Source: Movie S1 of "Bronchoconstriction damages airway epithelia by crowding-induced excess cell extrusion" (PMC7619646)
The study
The authors use living mouse lung slices, live mice and human asthma tissue to ask how contraction of the airway smooth muscle affects the epithelium lining the airways. Slices come from unprimed mice or from mice immune-primed with ovalbumin or house dust mite to give asthma-like airways.

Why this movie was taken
It is the unprimed control for the comparison with primed airways. It shows a bronchiole in an ex vivo lung slice from a healthy, unprimed mouse, treated with 0.5 g/mL (500 mg/ml) methacholine, a drug used to provoke airway smooth muscle contraction. It is one panel of live brightfield imaging, with no fluorescent marker; colours carry no label information. The printed clock (min:sec) runs from 00:00 to 15:00 over 61 frames, so about 15 s apart if evenly spaced. Scale bar 50 µm, taken from the matching figure stills. Red arrowheads are added by the authors. Mouse strain and the exact moment of drug addition are not stated for this movie.

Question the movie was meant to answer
How, if at all, do the airway opening and the epithelial cells of an unprimed bronchiole change during 15 min of methacholine?

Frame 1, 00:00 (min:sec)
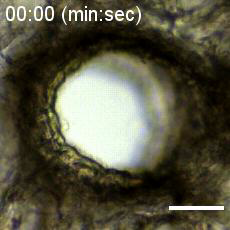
This bronchiole is a small conducting airway: a single layer of epithelium, in mice mostly ciliated and secretory club cells, faces the lumen, with a band of smooth muscle wrapped beneath it and alveolar tissue tethered outside. Normally the epithelium forms a sealed, self-cleaning barrier, while the muscle sets airway calibre. Methacholine mimics acetylcholine; it acts mainly through M3 muscarinic receptors, raising calcium in the muscle and driving actomyosin shortening. The muscle encircles the tube, so its shortening should narrow the lumen and squeeze the epithelium into a smaller perimeter, forcing cells to fold, crowd or leave the layer. The movie asks how a healthy airway copes with that load.

At the start the airway is open and apparently relaxed, with a rounded lumen roughly 80–100 µm across. The epithelium follows the wall as a continuous, gently scalloped layer without deep folds, best resolved along one side; the opposite wall lies out of focus, so its cells cannot be judged. One small rounded body, about 7 µm wide, sits against the luminal surface. It could be an apical bleb, a shed cell or a bubble, and because it is already present it cannot be credited to contraction seen here. Muscle is not separately distinguishable in the dark surrounding wall.

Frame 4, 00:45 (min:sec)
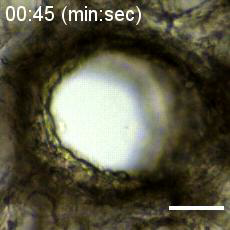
The airway has not measurably constricted in the first 45 s. The lumen keeps its rounded outline and its calibre of roughly 80–85 µm across the clear opening. The wall and the surrounding alveolar tissue have moved together, by about 4 µm on the well-resolved side and less on the far side, so this looks like slice drift or a gentle pull on the whole piece, not muscle shortening around the tube. Either the methacholine has not yet reached the muscle in effective amounts, or the muscle has not built enough force to overcome the tethering tissue; the unstated time of addition leaves both open.

The epithelium stays continuous. Toward its lower end, a few cells now show rounder luminal tops, which may be early apical bulging as the cells are squeezed, but a small focus change could do the same. Cilia cannot be recognised at this resolution, so neither their presence nor their beating can be used to judge the cells' health. The small rounded body travels with the same stretch of epithelium, so it is probably attached to it, which makes a free-floating bubble less likely.

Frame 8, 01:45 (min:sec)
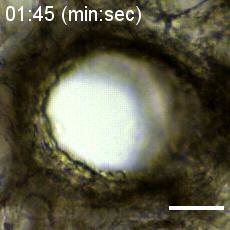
The airway is still not constricting at 01:45. The well-resolved wall has moved outward by about 4–5 µm, while the surrounding alveolar tissue has shifted about 2–3 µm the same way. Most of this is probably the slice moving or being pulled again, since muscle shortening around the tube should bring opposite walls together. The clear opening remains about 80–85 µm wide; its blurred upper margin has edged inward slightly, but a small tilt or focus change could explain that. In other lung slices, a strong muscarinic dose usually narrows airways within a minute or two of reaching the muscle, so effective drug exposure may be only starting.

The epithelium remains continuous and unfolded, with no cell seen leaving. The few rounded luminal tops at its lower end persist and look more distinct. Without narrowing, compression is a weak explanation for them; ordinary domed club-cell tops coming into focus now seem likelier. The small rounded body still stays beside the same stretch of wall.

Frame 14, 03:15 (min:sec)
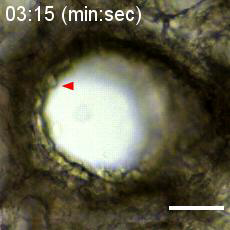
The first local epithelial change appears before any clear narrowing. One cell on the upper part of the well-resolved wall now bulges into the lumen, forming a rounded knob roughly 8–10 µm across where the surface was smoother, and the authors mark this spot from 02:45. The cell is still joined to the layer. It may be starting to extrude, with its neighbours squeezing it apically, but an apical bleb or a slight focus change could look similar. The clear opening remains about 80 µm wide, so if muscle force is responsible, it is local or too small to register as narrowing here.

A faint, blurred body roughly 10–13 µm wide also appears near the wall and drifts about 20 µm into the lumen over a minute. It could be a shed cell, mucus or debris; its release is not visible. The older small body stays at the wall, so it is not simply this one detaching. Elsewhere the resolved epithelium remains continuous, without deep folds.

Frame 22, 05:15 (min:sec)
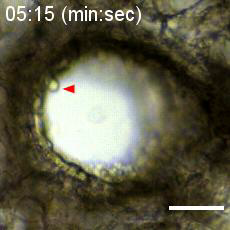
The marked epithelial cell is now well into what looks like extrusion. Its knob rounds up into a sharp-edged, refractile sphere about 10 µm across, mostly by 04:15, then stays attached to the wall through 05:15. In other epithelia, a crowded cell is ejected apically by actomyosin contraction at the base of that cell and its neighbours (PMC12571905). That is probably happening here, although the contractile ring and basal side are not visible. Its near whole-cell size and persistence make a focus change unlikely, but a large apical bleb remains possible.

On the lower wall, one unmarked rounded body behaves like a cell that has come loose. It comes into view by about 03:45, roughly 9 µm across, then travels about 16 µm along and off the wall between 04:00 and 04:30; by 04:45 it sits against the clustered cell tops and cannot be told apart afterwards. A cell held in its layer should not move that far in half a minute while its neighbours stay put, so it was probably shed already or hanging by a thread, although its origin is out of focus and mucus or debris is possible. Around it, more cells show rounded, clustered tops that stand a few micrometres further into the lumen. The outer rim of the opening has not drawn in, so this suggests local bulging or cells coming into focus, not narrowing of the tube. The faint body in the lumen drifts only another 12 µm or so.

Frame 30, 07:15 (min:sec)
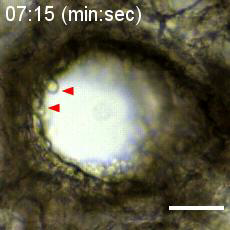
The epithelium begins a second local change while the first cell stalls partway out. From 05:45 the authors mark a second site about 20 µm further down the same wall, perhaps two or three cells away, where a small pale bulge then shows on the luminal surface. It grows little by 07:15 and is far less rounded than the first cell, so early extrusion is plausible but a bleb is not excluded. The first cell stays a sphere of about 10 µm attached to the wall. Its persistence for about three minutes suggests that rounding up is faster than final detachment, probably because adhesions to its neighbours remain.

The poorly focused far wall and lower wall now show more rounded cell tops, and the clear opening between them loses a few micrometres. The outer rim of the lumen keeps its diameter, so the muscle has not visibly tightened the tube; cell tops bulging into the opening, or coming into focus there, explain the loss better than constriction. The resolved layer shows no gap or deep fold, so any cell loss here is sparse.

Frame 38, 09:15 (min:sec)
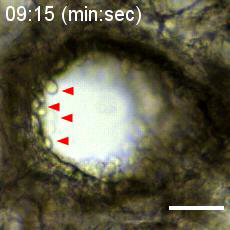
The epithelial response is spreading from isolated cells to several neighbours along the resolved wall, although the airway still shows no clear narrowing. The first cell remains a sphere about 10 µm across and still attached, so its stall now lasts about five minutes. At the second site, the vague bulge has resolved into two small rounded bodies, each roughly 5–6 µm. From 08:15 the authors mark two more sites. Further down, a small rounded profile enlarges by 09:15 into a knob about 7 by 10 µm, plausibly another cell being pushed out. Between these sites lies a pale, thin-edged, low-contrast bulge about 15 µm long. Its lower end coincides with the small rounded body that has sat on this stretch since 00:00, so only the upper part, visible from about 07:30, is new. That new part could be an apical bleb or a cell starting to round up.

The lower wall's rounded tops also protrude further, which would fit crowding but is not proof of it, because the outer rim of the opening has kept its diameter. Muscle tension without shortening, drug effects on epithelial cells or slice stress could each contribute. No marked cell visibly detaches, and no gap opens.

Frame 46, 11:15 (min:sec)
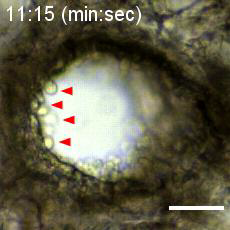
The epithelium is now rounding up almost side by side along the resolved wall, while the airway stays open. The pale bulge between the second and fourth sites is seen by about 09:45 to be two rounded bodies. The upper one, at the third marked site, is new and about 10 µm across, so a cell starting to extrude fits it at least as well as a bleb, although its low contrast leaves a swollen bleb or an out-of-focus cell possible. The lower one, about 7–8 µm, has the size and place of the small body attached here since 00:00, so it is probably that same body and not a fresh response to the drug. The lowest marked cell rounds from a knob into a refractile body of about 8–9 µm, repeating the first cell's course, and the lower body at the second site becomes brighter and fuller.

The first cell is still attached after about seven minutes, and none of the other marked cells detaches. Clustering suggests shared local crowding or weakened adhesion, but with no clear narrowing, slice stress or direct drug effects remain possible. The rest of the layer shows no gap or deep fold.

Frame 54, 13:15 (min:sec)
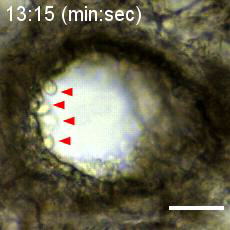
The epithelium has moved from starting new protrusions to a slower phase, with little progress toward release. The main change is at the second site, where the lower body goes from a roughly 8 µm sphere to a tilted oval about 10–11 µm long by 12:15, leaning into the lumen but still joined to the layer. It is now close to whole-cell size, so extrusion fits better than a small bleb, probably with neighbours squeezing its base while remaining adhesions hold it at an angle.

The first cell has stayed a tethered sphere for about nine minutes, its diameter steady near 10 µm, and the lowest marked cell is also still attached. Of the two pale bodies between them, the lower, probably the one present since the start, has become less distinct; it could be retracting, leaving the focal plane or being hidden by the enlarging cells beside it. The lower wall's rounded tops advance no further. The rim of the opening keeps its diameter, so no muscle shortening can be read from this interval, and the resolved layer shows no visible gap or deep fold.

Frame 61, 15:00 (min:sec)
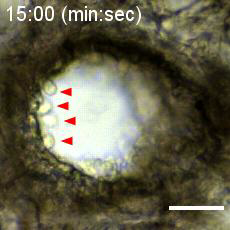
The epithelium ends the 15 minutes with its marked cells still held in what looks like late extrusion. The lowest marked cell swells or emerges further, from about 8–9 µm to roughly 9 by 12 µm, and the upper pale body at the third site becomes a compact, clearer sphere, so a whole cell rounding up now fits it better than a bleb, though focus may contribute. Its lower neighbour, probably the body present before any response, has faded almost from view. The second-site oval sits slightly further into the lumen, but the first cell is unchanged after more than ten minutes. Basal or junctional adhesions, not visible here, probably hold the marked cells.

This unprimed bronchiole has not measurably constricted. The outer rim of its lumen is about as wide as at 00:00 (roughly 105 and 102 µm), and only the clear core is slightly smaller, because rounded cells stand in it and the far wall is blurred. The whole slice has slid by about 11–18 µm, most on the resolved side, a motion that would not close the tube. The resolved epithelium rounded up cells locally without an open gap, a deep fold or mass shedding. Muscle tension too weak to close the tube may have loaded the layer, but slice stress, osmotic stress or a direct methacholine effect remains possible.

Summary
In a bronchiole, smooth muscle encircles a sealed epithelial layer. Methacholine, acting mainly through M3 receptors, normally shortens that muscle and compresses the layer; in other epithelia, crowded cells are extruded apically. Here the airway stayed wide open. Through 01:45 its wall mostly moved with the whole slice, and the resolved epithelium remained unfolded, with one small body already on its surface.

One cell then bulged into the lumen (marked from 02:45) and rounded into a sphere of about 10 µm by 04:15. A second site was marked from 05:45 and two more from 08:15, so rounded bodies lined one stretch of wall by 11:15; one of the pale ones is probably the body present since 00:00. Several enlarged by 15:00, but no marked cell detached. One unmarked body on the lower wall, about 9 µm across, travelled roughly 16 µm between 04:00 and 04:30, so a cell was probably loose there. Rounded tops also collected along the lower and far walls.

The outer rim of the lumen measured about 102 µm at the start and 105 µm at the end. The clear core lost about 4 µm, which protruding cells and blur can explain, so muscle shortening is not established.

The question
The movie answers partly. The opening changed little: comparing 00:00 with 15:00, the airway neither closed nor folded deeply, and any narrowing is within the uncertainty from drift and focus. In the authors' companion movie of a house-dust-mite-primed slice at the same dose, the opening almost disappears by about 10 minutes, so that dose can close an airway, though the two come from different slices. The epithelium here did change. It was unfolded at 00:00 and 01:45, had one sphere and a second small bulge at 07:15, and carried a row of rounded cells or large blebs at 11:15 and 15:00. The resolved layer showed no open gap and no mass shedding.

What remains open is whether the bodies are whole extruding cells, as the authors' legend reads the marked ones, whether muscle force caused them, and what the poorly focused far wall did. One unprimed airway with no untreated slice cannot settle these.

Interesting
Epithelial cells rounded up without measurable narrowing (fairly sure). Muscle tension might load the layer without closing the tube, or the drug might act directly; 500 mg/ml, if that is the bath concentration, is molar and strongly hyperosmotic. Transient hypertonic treatment alone roughly doubled bronchial epithelial extrusion within 30 minutes in mouse lung slices (PMC12571905). Test a dose series, an osmolarity-matched control and a muscle relaxant, tracking calibre in three dimensions.

The first cell rounded within about 90 s of being marked, then stayed attached at about 10 µm for more than ten minutes (sure of the persistence, unsure of the cause). Remaining adhesions, mucus or cilia might hold it, or it may be a stable bleb. Labelled membranes, nuclei, actin and E-cadherin, followed by gentle flow, would separate these.

Protrusions appeared in sequence along one stretch of wall (moderately sure; the other walls were poorly focused). One departing cell might destabilise its neighbours, or the whole stretch, which already carried a rounded body before the response, might share crowding or damage. Map extrusion around the full circumference, then ablate or trigger single cells and watch their neighbours.

